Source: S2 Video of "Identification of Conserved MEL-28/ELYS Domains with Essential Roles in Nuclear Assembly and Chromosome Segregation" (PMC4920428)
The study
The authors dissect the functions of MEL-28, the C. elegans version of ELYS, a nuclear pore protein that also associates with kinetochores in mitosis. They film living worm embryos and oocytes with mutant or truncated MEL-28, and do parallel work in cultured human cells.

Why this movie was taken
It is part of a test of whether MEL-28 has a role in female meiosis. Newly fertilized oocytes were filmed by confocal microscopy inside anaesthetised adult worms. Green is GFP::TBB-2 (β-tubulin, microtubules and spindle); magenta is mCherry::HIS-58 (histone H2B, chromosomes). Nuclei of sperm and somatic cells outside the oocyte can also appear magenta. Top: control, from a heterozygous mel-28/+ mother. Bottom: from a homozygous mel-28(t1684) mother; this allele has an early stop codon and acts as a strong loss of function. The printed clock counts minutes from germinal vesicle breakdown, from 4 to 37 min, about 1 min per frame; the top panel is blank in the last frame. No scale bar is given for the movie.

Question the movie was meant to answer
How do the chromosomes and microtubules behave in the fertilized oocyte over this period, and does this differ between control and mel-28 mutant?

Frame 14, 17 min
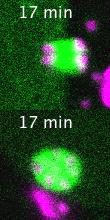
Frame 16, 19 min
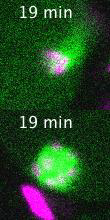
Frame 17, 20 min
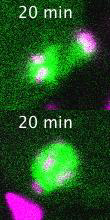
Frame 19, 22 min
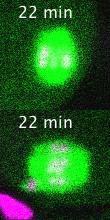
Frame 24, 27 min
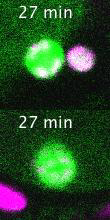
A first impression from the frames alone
The mutant spindle shrinks, regrows and shrinks again on schedule while keeping most of its chromosomes. Seen: the mutant spindle reaches a small round form by 19 min, regrows to a broad barrel with aligned chromosomes at 22 min, and shrinks again by 27-28 min. The control passes through anaphase I, metaphase II and anaphase II in the same minutes. Only one small body leaves the mutant spindle. Inference: the meiotic clock may drive two spindle cycles without a completed first division, so the second spindle carries an undivided set. This would uncouple cell-cycle progress from segregation and imply no effective checkpoint arrest. A single, late meiosis I with fluctuating spindle size remains possible.

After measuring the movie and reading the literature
Failed first division, yet second spindle forms anyway
In the one filmed worm egg lacking the protein MEL-28, the chromosomes do not part in the first division, yet the spindle still regrows and collapses when a normal egg builds and dismantles its second spindle, apparently with more chromosome bodies on it than normal.

The tests that would settle this (cohesin or separase markers, three-dimensional chromosome counts, more oocytes) cannot be run on this material; the evidence is one mutant oocyte of one.

A worm oocyte divides twice in half an hour, discarding half its chromosomes each time. The reader saw the mel-28 spindle shrink, regrow and shrink again on the control's timetable while keeping its chromosomes.

Regrowth and second collapse are real. Area nearly doubles from 19 to 25 min (1.84-2.10x, 8 of 8 settings) and falls to 0.31-0.41 by 28 min. The control is smallest at 18-19, largest at 24 and collapses by 28-29 min. The first shrink is much weaker than stated: the mutant falls only to 0.77-0.99 of its earlier area, the control to 0.19-0.34. The spindle turns during filming, but two apparently end-on views (18 and 26 min) differ 1.6-fold.

No two-plate separation appears at 14-20 min. One chromosome-sized body lies beside the spindle at 20-22 min; its fate is unknown. Counted in every frame, spots have medians of 4-7.5 at 8-19 min and 7-10 in 7 of 8 frames at 22-29 min; the control at metaphase II shows 2-5. Against a clean rise: 7-7.5 already at 18-19 min, 4-5 at 20-21, 6 at 27, wide ranges in some frames, and 9 in the control at 27 min, during anaphase II. Published work takes more than six chromosomes in an end-on metaphase II spindle as first polar body failure (PMC11222656); the mutant's end-on frame at 26 min gives 8.

I favour two spindle cycles with a failed first segregation in this oocyte (about 75%) over one late meiosis I (about 15%), which must match the timetable, gain spots and skip meiosis II. Loss of cohesion on time is inferred. Cause and checkpoint status are untested.

Other movies cannot repeat it: S1, with MEL-28, supports the control timetable; S4 starts after meiosis.

The paper says chromosomes fail to segregate in anaphase I (5/6) and anaphase II (4/6), with none or one polar body, implying two cycles. Fig 1C skips 19-25 min; Fig 3 shows only later embryos. Passing into meiosis II after failed segregation is known: klp-18 RNAi blocks both divisions (PMC7571700). Two Hattersley papers on MEL-28 in meiosis could not be read. The finding mostly makes explicit what the paper states: a new case of a known kind, of modest interest.

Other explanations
(1) A single, late meiosis I with fluctuating spindle size: about 15%. For: no separation at 17-19 min; first shrink nearly vanishes at strict thresholds; counts noisy. Against: near-doubling in step with control metaphase II; more than six spots in 7 of 8 frames at 22-29 min; exit follows directly, so meiosis II would be skipped.
(2) Turning or focus change mimics the size cycle: about 8% as the main cause. For: obvious turning (rosette 18 min, barrel 22-25, ring 26). Against: two apparently end-on views differ 1.6-fold in area; smooth change over 19-25 min; relative threshold.
(3) Saturation, bleaching or repeated frames: about 2%. Saturated pixels 2-9% in the mutant at 13-27 min; regrowth holds in 8 of 8 settings; no repeated frames.

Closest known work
Nearest opened: PMC11222656: Ran-GEF (RAN-3) depletion; in 5/16 sequences chromosomes bound for the first polar body merged into the metaphase II spindle, inferred from more than six end-on (eight shown). Same outcome and criterion; differs in that anaphase I occurs there first.
PMC4920428 (source, opened): same oocyte; reports failure at both anaphases, not spindle size or count.
PMC7571700 (opened): klp-18 RNAi gives 'fully penetrant absence of chromosome segregation' in meiosis I and II, and mutants are followed into meiosis II. Same logic, different genes.
PMC10005782 (opened): CLS-2 mutants that often attempt no segregation and fail polar body extrusion.
PMC10329006 (opened): KNL-1 loss, co-segregating bivalents, aneuploid meiosis II oocytes.
PMC5614648 (opened): klp-15/16, aneuploid meiosis II counts.
Left as new: only the measured regrowth and the raised spot count in one mel-28 oocyte. Hattersley 2016 (PMC5094371, not in the open collection) and 2022 (not found) study MEL-28 in oocyte meiosis and may contain even this; known to me only from citations.

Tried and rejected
Integrated red signal as DNA retained: rejected, follows focus (126,000 at 15 min to 63,000 at 28 min, with similar swings in the control). Spot brightness as bivalent versus univalent: unusable, since an end-on plane may catch one half. Fixed-threshold area: same direction but brightness-sensitive. S4 as a second mutant: begins after meiosis. S1 metaphase II count: signal too dim for a firm number, about 5-6 bodies at 24 min.

